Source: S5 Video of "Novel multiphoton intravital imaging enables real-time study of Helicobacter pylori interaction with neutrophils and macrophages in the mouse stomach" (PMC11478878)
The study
The authors expose the inner gastric mucosa of living, anaesthetised mice, hold it under a suction ring with an imaging window, and film immune cells by multiphoton microscopy with live drift correction, in mice infected with the stomach bacterium H. pylori for 24 hours or 6 weeks.

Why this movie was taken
It is part of the description of resident macrophages in the infected mucosa. The mouse is a CX3CR1-GFP reporter infected with RFP-expressing H. pylori for 24 hours. Green: CX3CR1-GFP macrophages. Red: H. pylori. Blue: second harmonic generation, which the caption says shows vessels. The first part shows the fluorescence images; the second part is a 3D surface rendering of macrophage (green) and bacteria (red), without the blue channel in the last frame. The printed clock reads 0:00 in the first frame and 23:58 in the last, most likely minutes:seconds; it may restart for the second part. The frame interval is not stated. Scale bar 5 µm.

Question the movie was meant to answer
How do the shape and position of macrophages, relative to nearby bacteria, behave over time in the living infected mucosa?

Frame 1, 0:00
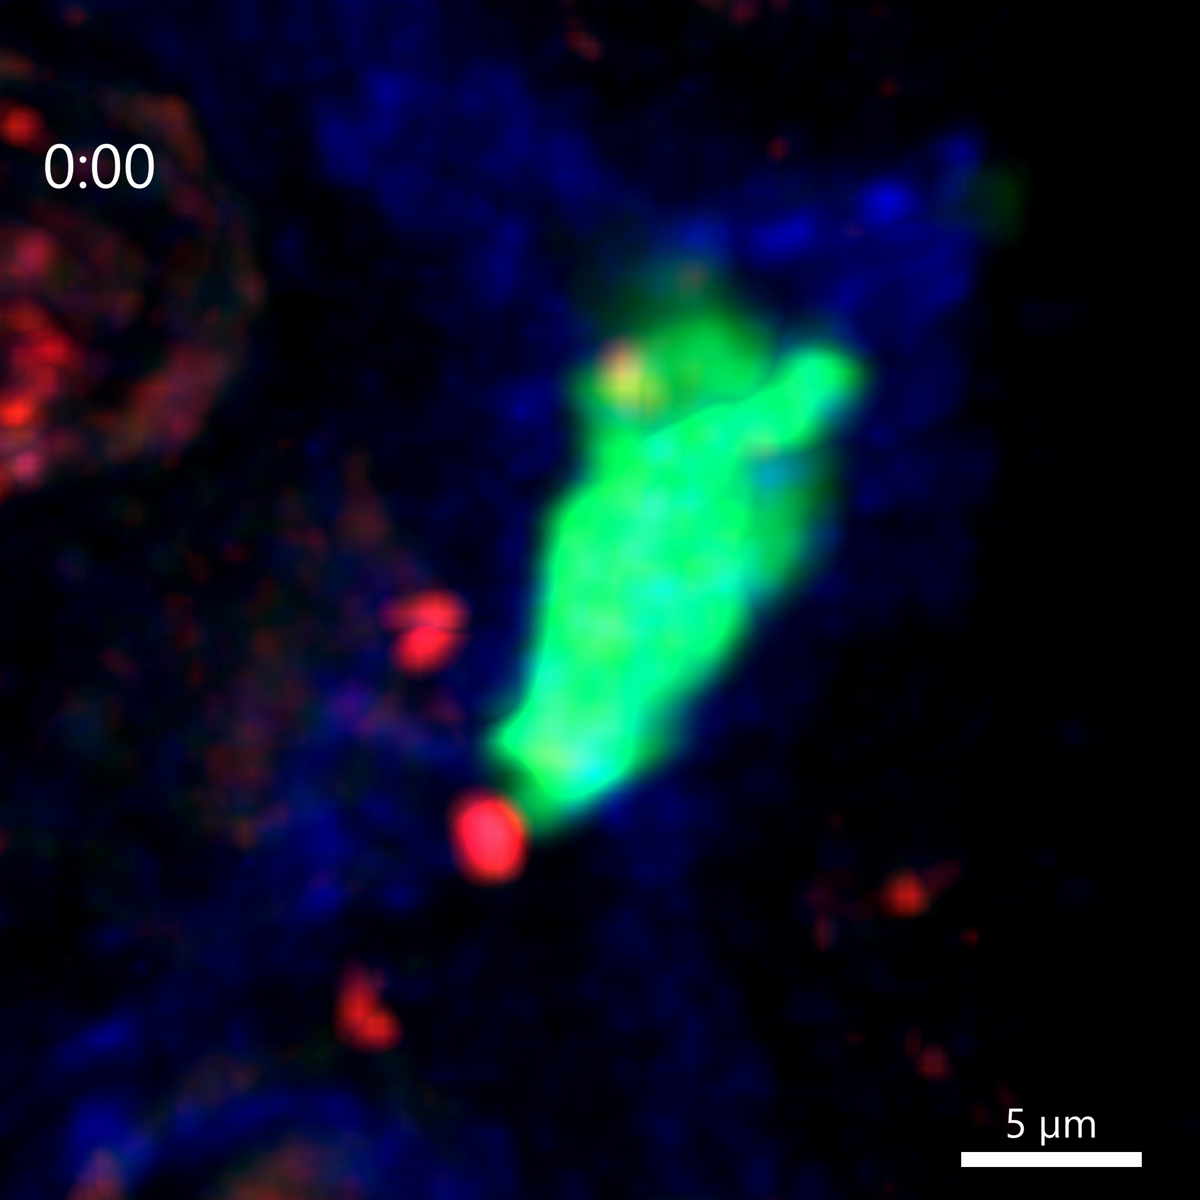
A resident macrophage sits in the connective tissue of a living mouse stomach, 24 hours after *H. pylori* arrived. GFP, made from the Cx3cr1 locus, marks the macrophage. RFP marks the bacteria, and second harmonic signal, which generally comes from fibrillar collagen, outlines the matrix that the caption relates to vessels. In other tissues, CX3CR1-positive macrophages hold their place and sample their surroundings with actin-driven protrusions, engulfing microbes that their receptors recognise. *H. pylori* lives mainly in mucus and gland lumens, so bacteria beside a macrophage would probably have crossed, or been carried across, the epithelium. The movie asks whether the macrophage reshapes or moves in response to them.

At the start the macrophage is elongated, about 16 µm long, with a blunt arm and a dimmer lobe at one end and a tapered opposite end. A compact RFP-bright body abuts that tapered end, and another lies about 2 µm from its flank. Both are broad for a single bacillus, so they may be clusters or blurred cells. A third signal overlaps the dim lobe; it could be an engulfed bacterium or one lying above or below. The fainter ring-shaped structure nearby is probably autofluorescent host tissue. One frame cannot separate contact from uptake.

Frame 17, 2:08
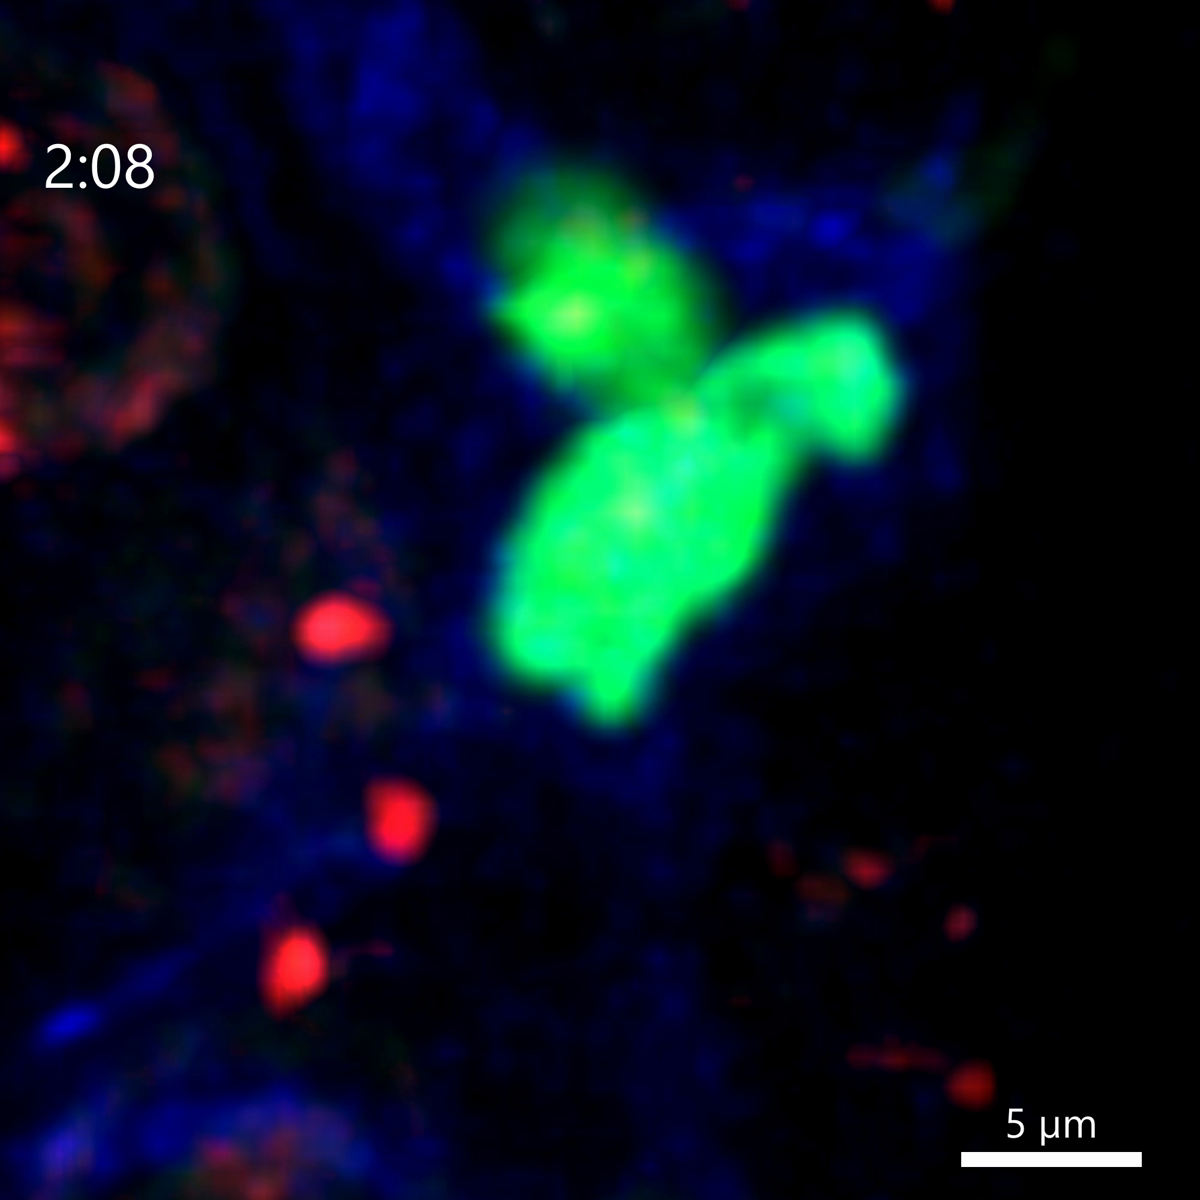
The macrophage is remodelling at both ends, giving up its contact with one bacterium without engulfing it. The first view is held for 24 s; in the next distinct one, at 0:32, the tapered end has already pulled back about 2 µm. It then lengthened and shortened without touching again, and now ends in a blunt, notched edge about 4 µm from that bacterium. The neighbouring bacteria shifted together by about 2.5 µm, keeping their spacing, so tissue movement explains part of the gap better than swimming does. Shortening probably reflects actomyosin contraction and loss of adhesion.

At the other end, the arm has swollen into a bent knob, while the dim lobe has become brighter and rounder, joined to the body by a narrow neck. This could be cytoplasm pushed into a protrusion, a change in depth, or a second macrophage. RFP signal stayed with the lobe until about 1:28, which favours cell-associated bacteria, but only pale specks remain. Loss of focus is as likely as RFP dimming inside a phagosome.

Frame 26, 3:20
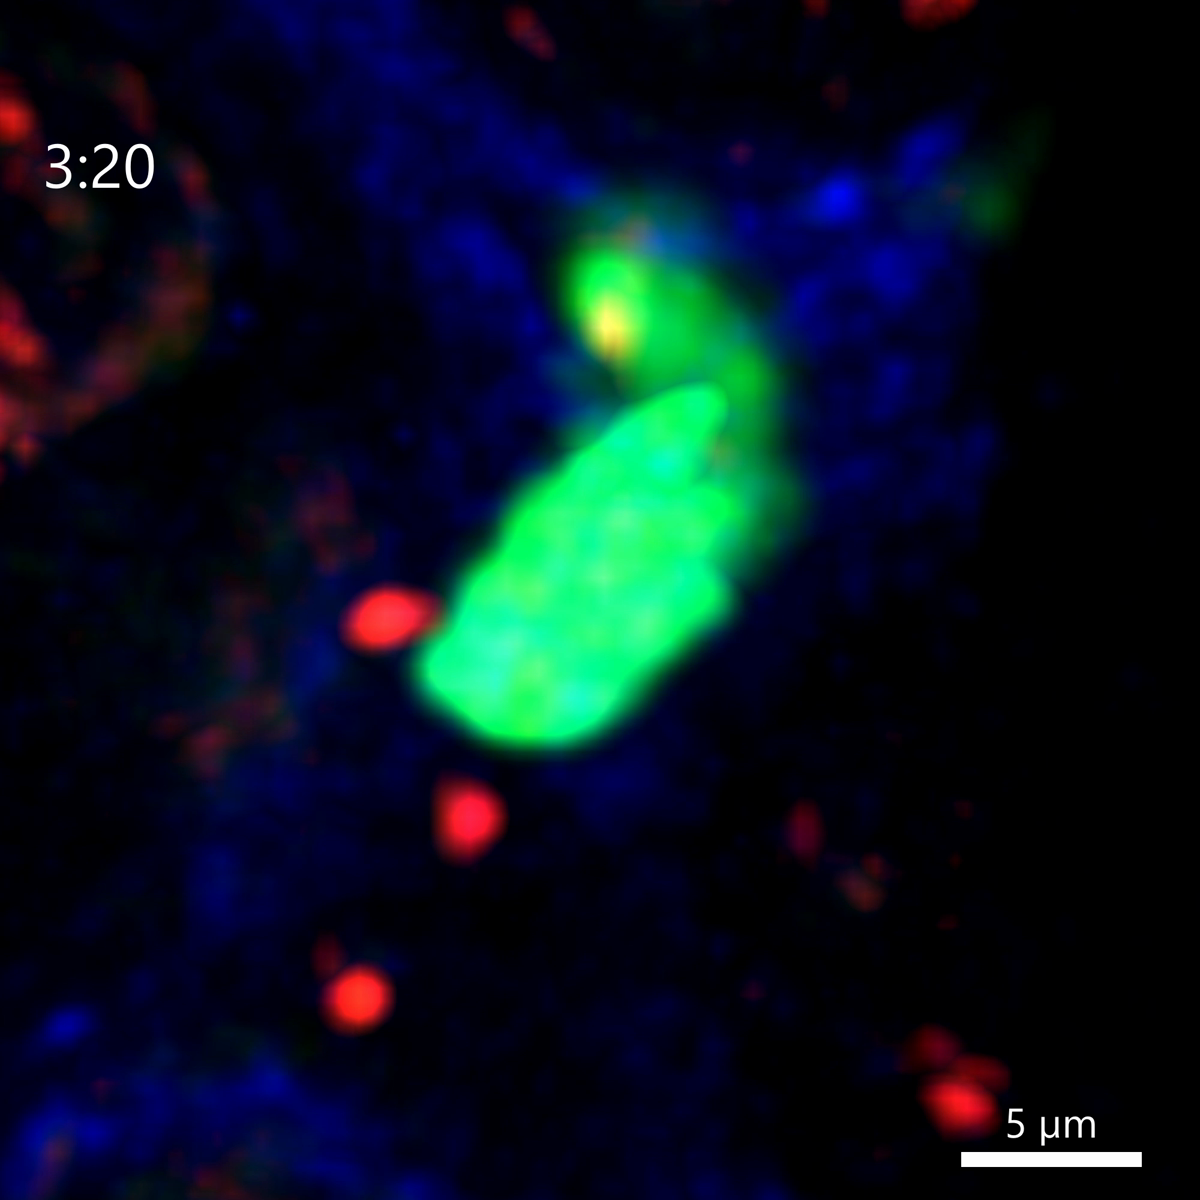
The macrophage has shifted its bulk toward the bacteria, bringing one into apparent contact but not engulfing it. The bent arm shortened to a knob by 2:32 and merged into a shoulder by 2:56. The opposite end narrowed, then bulged, and by 3:20 is a broad, smooth front touching the flank bacterium, which was about 3 µm away. The nearby bacteria moved roughly together by 1–2 µm, so tissue movement closed part of the gap. The macrophage's edge advanced about 2 µm the opposite way, so shared drift cannot explain the rest. Probably, contraction at the arm and actin-driven spreading moved cytoplasm forward; chemotaxis is unproven, and tilting could contribute.

The dim lobe now curves behind the body, and its RFP signal has returned strongly. The earlier fading was therefore more likely a focus change than quenching in a phagosome. This favours bacteria associated with the lobe, but overlap alone does not prove uptake.

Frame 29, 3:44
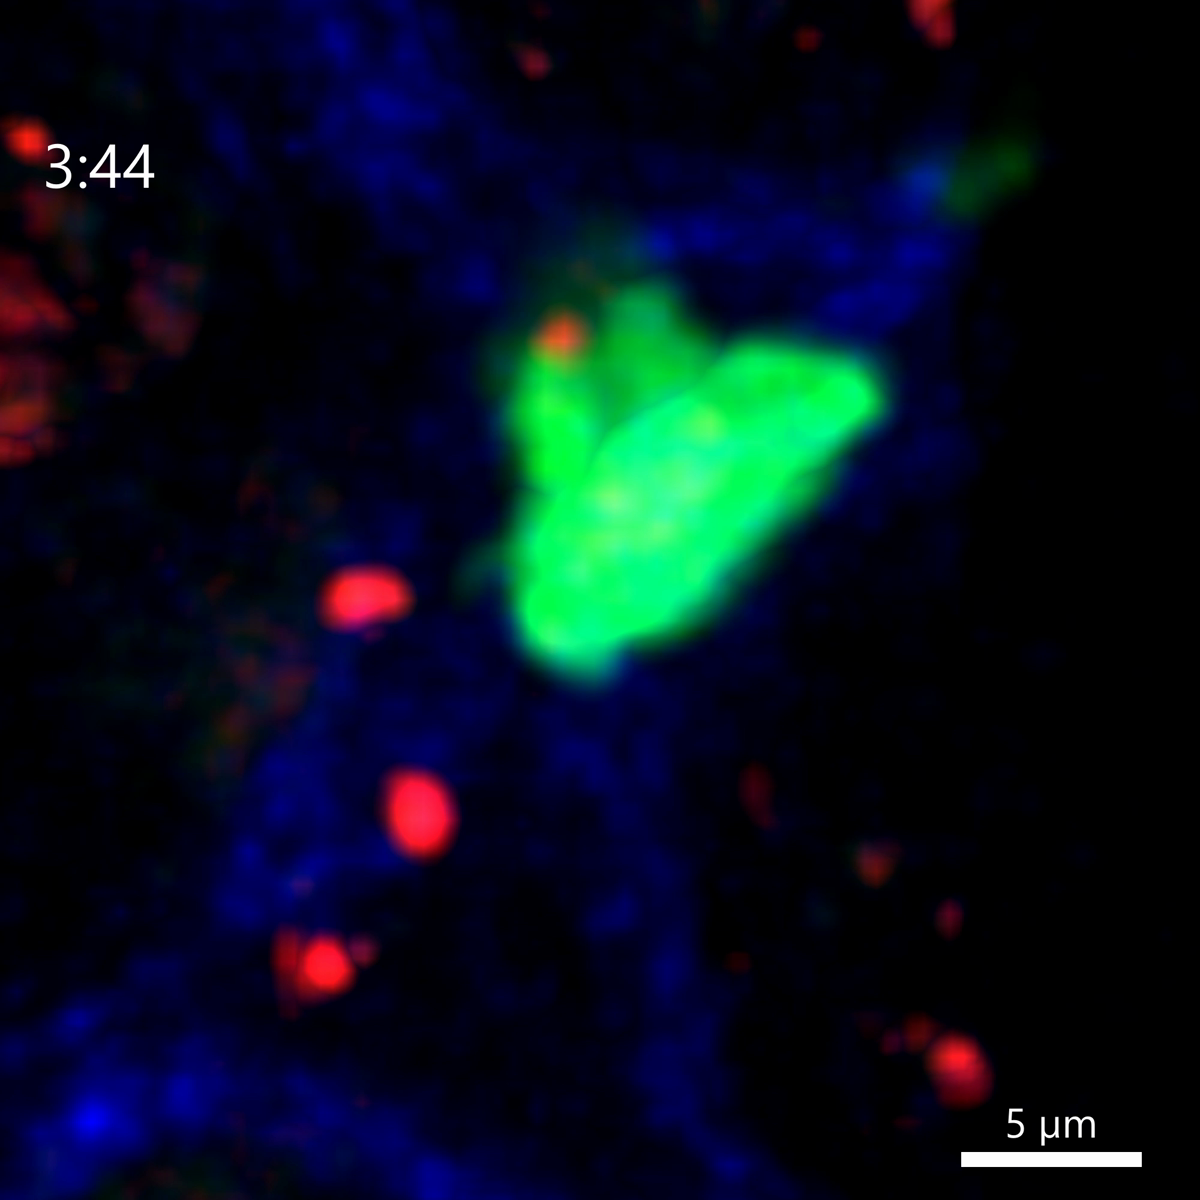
The macrophage withdraws its broad front from the flank bacterium, leaving it outside, so the apparent contact did not become engulfment. About 3 µm now separates them, with only a faint wisp of GFP, possibly a thin process, in the gap. The nearby bacteria shifted about 1 µm together, but the macrophage's near edge drew back about 2–3 µm the other way, so shared tissue movement explains only part of the gap. Meanwhile its opposite end reached about 4 µm outward as a blunt arm. Probably the front contracted and lost adhesion while actin pushed cytoplasm into the arm. All of this falls between two views 24 s apart, so tilting or a change in depth could contribute as much as true protrusion.

The dimmer lobe now resembles two projections, with the RFP signal at the tip of one. Moving with the lobe favours association, but its position could mean surface binding rather than uptake.

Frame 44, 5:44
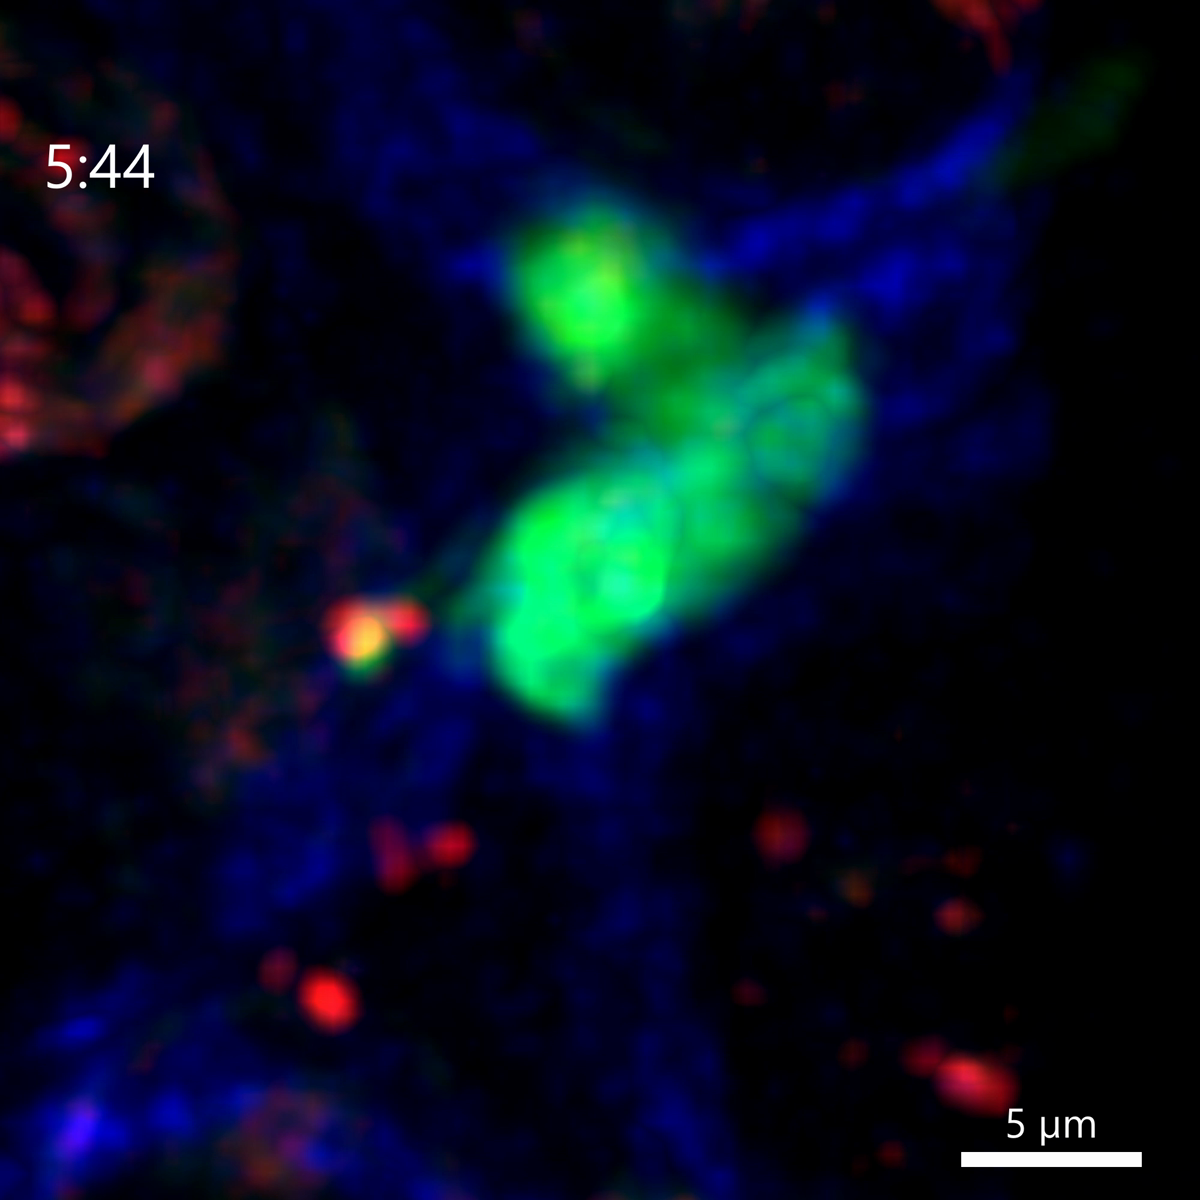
The macrophage is probably probing the flank bacterium with a thin process while its body stays outside. GFP reaches from the body toward that bacterium by 5:20, with a small GFP spot on the bacterium's near side. By 5:44 the spot overlaps part of the RFP signal. This supports the earlier faint wisp being a real process. The neighbouring bacteria lack the spot, which argues against bleed-through. The spot could be a swollen process tip or an early phagocytic cup, but overlap in depth or a shed fragment remains possible, and uptake is not shown.

The opposite end shrank to a bent knob at 4:24, split into short fingers by 5:04, then merged into a rounded shoulder, probably through repeated actin-driven protrusion and retraction. Curved outlines in the body could be folds or vacuoles.

The lobe has rounded up, linked to the body by a dimmer bridge. Its distinct RFP signal faded after 4:24, leaving weak specks, so the bacterium's fate is unresolved. The unchanged view at 4:00 is probably another repeated image.

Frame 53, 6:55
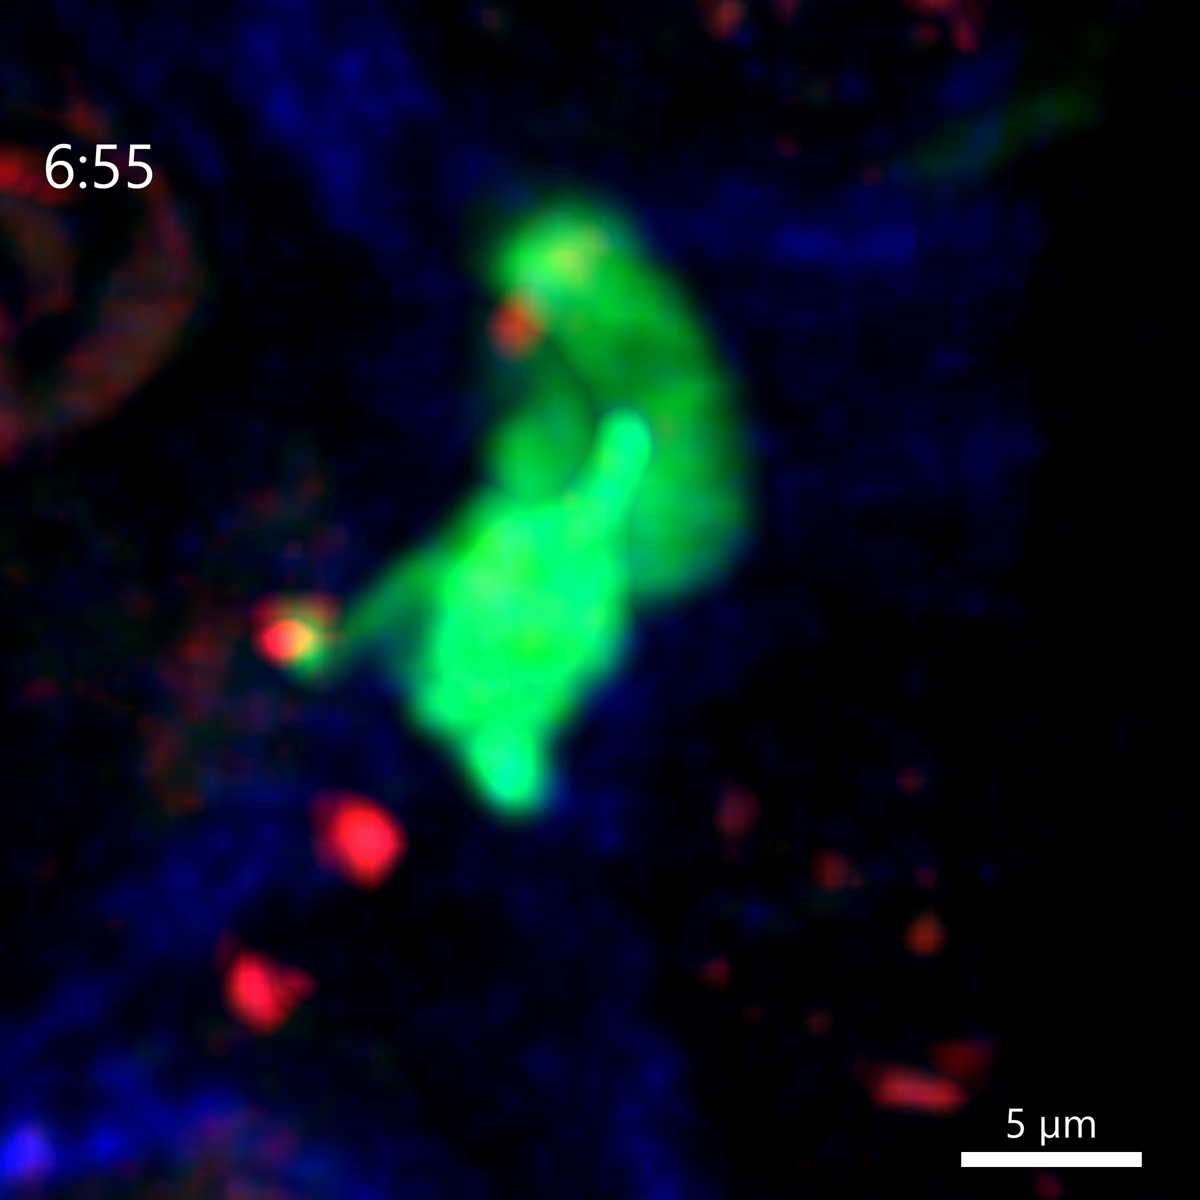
The macrophage keeps its thin process on the flank bacterium while its body withdraws one arm and probes at both ends. The process is clearer by 6:31 and links the body to the GFP spot, so a retained extension now looks likelier than a shed fragment. The spot lies beside the bacterium from 6:07, then partly overlaps it again by 6:55. This favours surface contact or changing viewing depth over a closing phagocytic cup.

Between 6:07 and 6:31, the knobbed arm draws in by about 5 µm and the body thickens, probably as contraction pushes cytoplasm forward. By 6:55 it has a narrow finger, which lies across the dim lobe, and, opposite it, a blunt knob now about 2 µm from another bacterium. The bacteria shifted together by 1–2 µm, explaining only part of this approach.

The dimmer lobe arcs behind the body with its own margin, favouring a second macrophage. RFP signal reappears at its inner edge, still suggesting association but not proving uptake. Repeated images suggest shapes are sampled only about every 24 s.

